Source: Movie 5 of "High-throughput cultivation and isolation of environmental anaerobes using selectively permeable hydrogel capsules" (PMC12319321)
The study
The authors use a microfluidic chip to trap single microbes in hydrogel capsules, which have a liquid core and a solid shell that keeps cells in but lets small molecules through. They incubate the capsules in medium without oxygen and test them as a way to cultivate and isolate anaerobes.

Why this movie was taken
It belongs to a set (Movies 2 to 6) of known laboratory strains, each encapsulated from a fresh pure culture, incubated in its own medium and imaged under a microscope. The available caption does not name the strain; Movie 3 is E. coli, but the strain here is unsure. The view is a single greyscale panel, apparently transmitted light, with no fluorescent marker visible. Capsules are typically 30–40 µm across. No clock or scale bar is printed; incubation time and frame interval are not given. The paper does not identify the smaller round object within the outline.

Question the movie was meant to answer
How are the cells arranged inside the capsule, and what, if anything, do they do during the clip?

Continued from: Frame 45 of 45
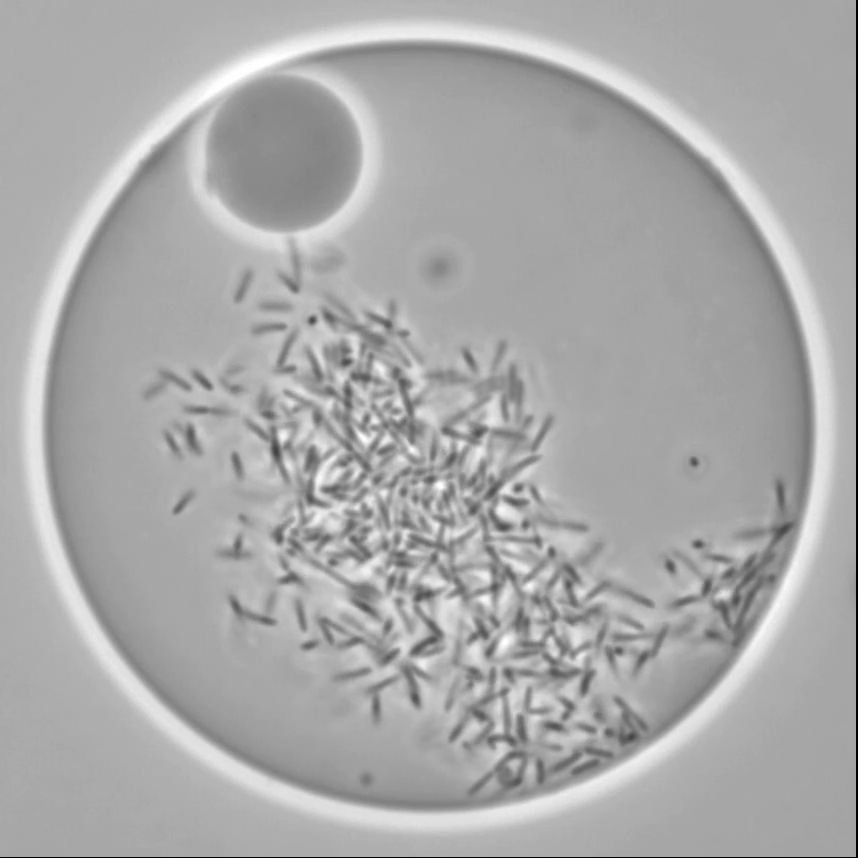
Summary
The capsule confines several hundred rod-shaped bacteria, while its shell, by design, should let nutrients and waste products pass. The rods are probably descendants of one or a few founders that divided before filming, but growth itself is not shown. From frame 1 to frame 45 they form an open, off-centre mass reaching the capsule edge, with a smaller group at the wall close by and some strays. Rods lie at many angles and depths, and none is evident inside the smaller round body.

No rod visibly swims, divides, detaches or joins, and no shared drift or colony expansion is seen. The cells are not frozen, however: they jiggle about fixed places while the capsule edge stays still. Taking the typical capsule width, the typical net shift over the clip is about 0.02 µm; the loosest rods shift by up to about 0.2 µm, and a few turn by roughly 10° or more. The spread of positions levels off with time, as expected for restrained Brownian motion. Attachment or a gel probably holds the cells, though very strong viscous slowing is not excluded. No clock is shown, and viability is unknown.

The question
The movie answers the question partly. It shows arrangement clearly: frames 1, 15, 25, 39 and 45 all show the same loose, multilayered mass, wall group and scattered rods, with much of the capsule empty. Cells are neither evenly dispersed nor packed into a compact ball.

For behaviour, it shows small, confined jiggling without swimming, rearrangement or division. Frames 15 to 20 show a marginal rod slipping by about 0.15 µm, and frames 29 to 39 show the lone dot moving about 0.1 µm and returning. That describes this clip, not what the strain can do. If its frames are spaced like those of the other clocked strain movies, at 0.10–0.23 s, it lasts only about 4–10 s. That is long enough to reveal swimming or free diffusion, but too short to show growth. It cannot distinguish non-motile from restrained cells, or living from dead ones.

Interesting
First, isolated rods are held at least as firmly as crowded ones, so crowding alone is not the restraint. In other movies of the set, including E. coli in Movie 3, loose cells travel through their capsules within seconds, so a very viscous core is not a general property of the method. The jiggle resembles that of bacteria tethered to glass in other work (PMC5491521). I am fairly confident of restraint, but not of its cause. Timed imaging with tracer beads, plus matrix staining, would help separate surface tethers from a soft matrix or a locally viscous core.

Second, the wall group may be part of the same colony rather than a separate one. Only about half a rod length separates it from the main mass in this view, so a second founder is not needed, though it is not excluded. Three-dimensional imaging would check for links, and encapsulating a mixture of two differently tagged strains, followed from loading, would test founder number.

Third, rods lie near the smaller round body but none is evident inside. It may be a droplet or separate polymer phase that excludes cells, though I have low confidence in its identity. Cell-free capsules, dyes that mark each phase and three-dimensional imaging would test this.

